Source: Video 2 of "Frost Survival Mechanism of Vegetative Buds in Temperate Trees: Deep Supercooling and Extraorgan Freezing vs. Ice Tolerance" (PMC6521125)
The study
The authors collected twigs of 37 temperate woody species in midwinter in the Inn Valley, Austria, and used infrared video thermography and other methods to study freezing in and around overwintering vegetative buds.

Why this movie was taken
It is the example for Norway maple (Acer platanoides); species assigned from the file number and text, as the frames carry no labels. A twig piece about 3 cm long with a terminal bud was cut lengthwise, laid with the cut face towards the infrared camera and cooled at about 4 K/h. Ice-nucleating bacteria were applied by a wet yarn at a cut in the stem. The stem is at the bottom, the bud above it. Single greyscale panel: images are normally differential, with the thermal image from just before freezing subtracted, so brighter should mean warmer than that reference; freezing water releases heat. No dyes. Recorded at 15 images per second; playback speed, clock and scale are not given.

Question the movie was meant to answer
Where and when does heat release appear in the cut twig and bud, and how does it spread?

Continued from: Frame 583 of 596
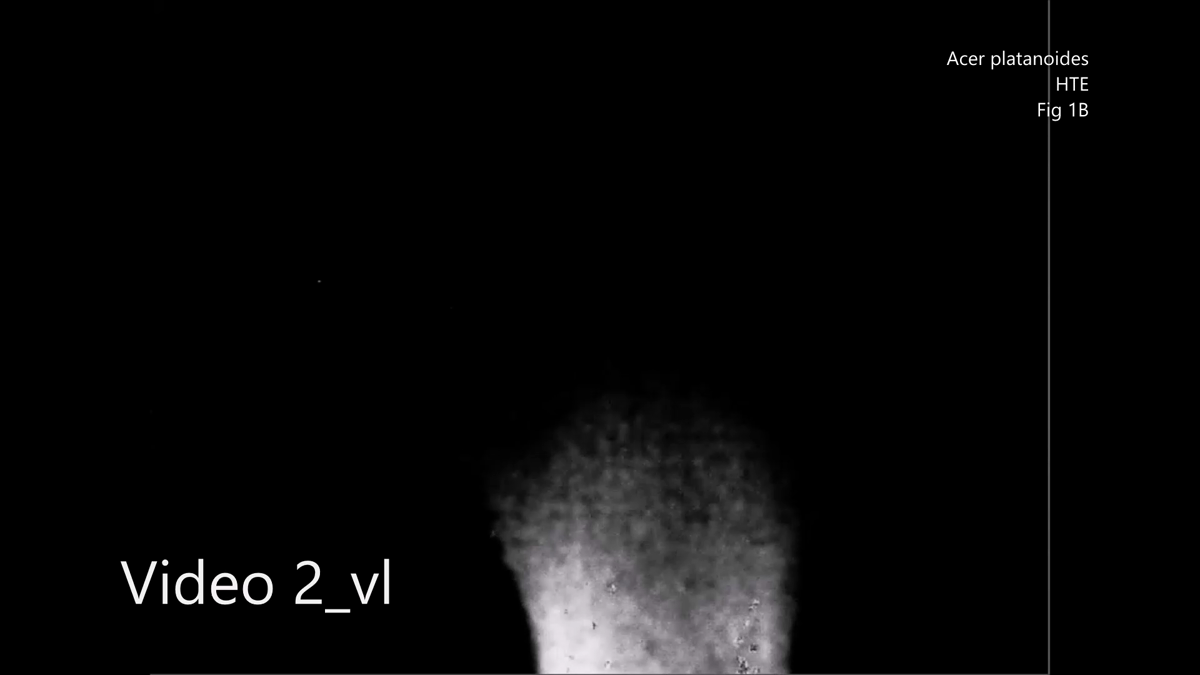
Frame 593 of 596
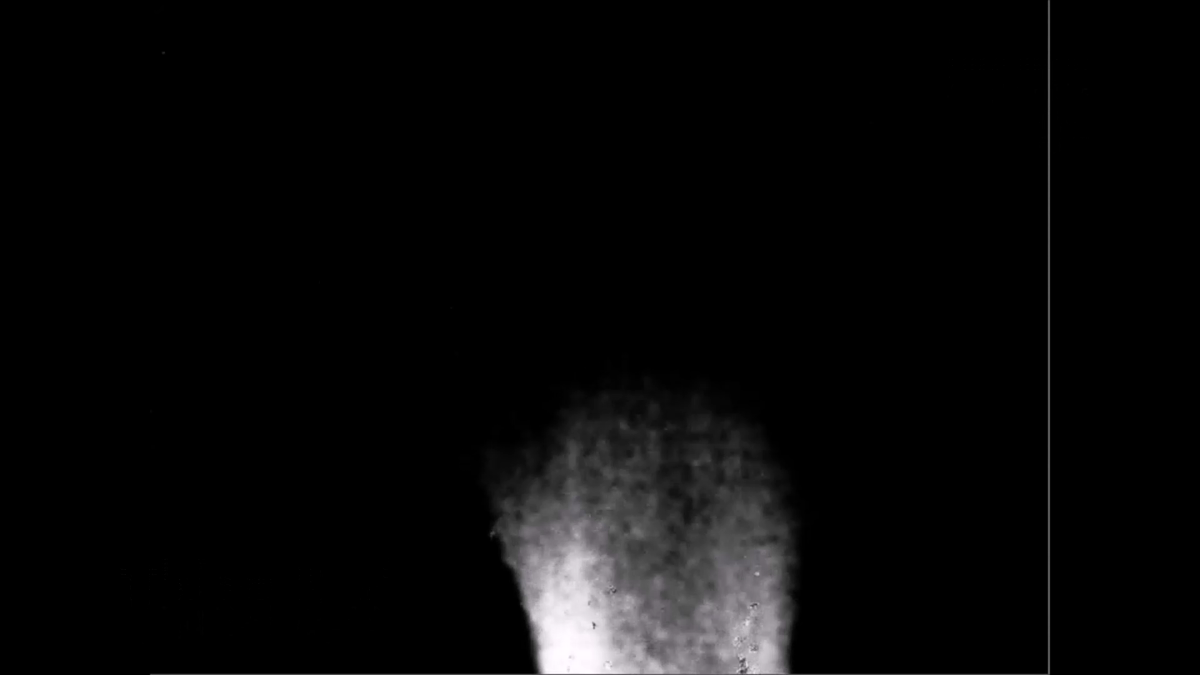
The maple stem still holds freezing heat in both xylem strips as the recording nears its end, with the first strip's core beside the cut strongest. Both strips brighten by about a fifth, but the display's ceiling and the pixel noise rise as well, so this probably reflects a changed display and not faster freezing. The pith doesn't share it: it brightens briefly, then dims back to about where it started, so it has cooled relative to the strips and separates them again. The blend into one dome was therefore only temporary, and wet xylem still warmed by freezing, beside pith that stores little heat, fits best. The far flank keeps its share of the warmth and now reaches almost as high as the first strip, so its separate, slower freezing remains probable.

The faint upper edge rises only slightly, within what the display change could cause, and no exotherm has appeared in the bud. Across the movie, heat release began at the nucleated cut, climbed one side of the stem, strengthened much later on the other, and stopped below the bud. In green alder, too, stem ice stops below the bud and leaves it supercooled [PMC6618773]. That fits an ice barrier at the bud base, but the movie cannot show what forms it, and weak freezing in the bud or scales could be hidden by the display range.

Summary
An overwintering maple twig can hold liquid water below its melting point until something templates ice; here that was probably bacteria at the stem cut. Freezing then releases latent heat, which warms the tissue. Up to about frame 43 the twig was probably supercooled, with only weak, fluctuating patterns; the blank at frame 43 is probably a new reference image. Heat appeared at the cut from about frame 47, first in the middle of the base. By frame 135 it was strongest on one flank, and by frames 183–225 it had climbed that flank as a lengthwise band beside the dark pith, probably following xylem. The band gained almost no height after about frame 240, and its upper part faded in steps while its base stayed warm to the end. The opposite flank was weakly warm near the cut for most of the movie, but strengthened and climbed lastingly only from about frame 505. The pith between them warmed and cooled repeatedly. The bud never visibly warmed after the reset. The file holds about 300 distinct images, each shown twice, but whether images were skipped is unknown, so I give frame numbers rather than durations.

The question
The movie answers the question partly. Heat release began at the nucleated cut (frame 47), intensified on one flank (135), spread up that side (183, 225) and stopped gaining height just below the bud (about 240). It climbed the opposite flank later (505 to the end). At frame 593 both flanks were warm and the faint upper edge still lay below the bud, whose outline is visible at frame 1. The order and route within the stem are fairly clear. The exact tissue is not, because conducted heat blurs xylem, bark and pith. Whether the bud stayed wholly ice-free is not proven by this movie alone: pixel noise shows that the display range widened about fourfold between frames 45 and 200, so weak freezing could be hidden. The companion Norway maple movie labelled LTE, for low-temperature exotherm, makes it much more likely. There, heat starts inside the bud and spreads through the shoot before the stem warms, in a position that matches this bud's outline, so at least most of the shoot's water was still unfrozen after stem freezing, assuming it is the same twig or a similar one cooled further.

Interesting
1. Both flanks' warmth finally reached similar heights below the bud, which suggests an ice barrier there rather than one sap column running out. In the companion movie, the bud's early freezing zone ends a short gap above this limit, about a fifth of a stem width if the framing is the same. In green alder, stem ice also stops below a supercooled bud [PMC6618773], and in cranberry the bud base has fewer, narrower conduits than the stem [PMC9115472]. I am fairly confident the front stopped, less so about the cause. Cryo-microscopy could locate ice, and dye uptake could show whether xylem continuity ends there.

2. One side froze well before the other, as if the two xylem strips were poorly connected once the twig was cut lengthwise. The lag is clear; its cause is a guess, since the yarn may have touched one side. Swapping the yarn's side and comparing intact twigs would test this.

3. The pith's warmth came and went far more than that of the first strip's upper part, probably because dry pith stores little heat and follows air temperature. The core beside the cut is no fair comparison, as it sat at the display's ceiling from about frame 217 to 469. I am moderately sure, but baseline shifts move every tissue at times, as at frame 471. Measuring pith water content and recording air temperature alongside raw, unsubtracted images would help.

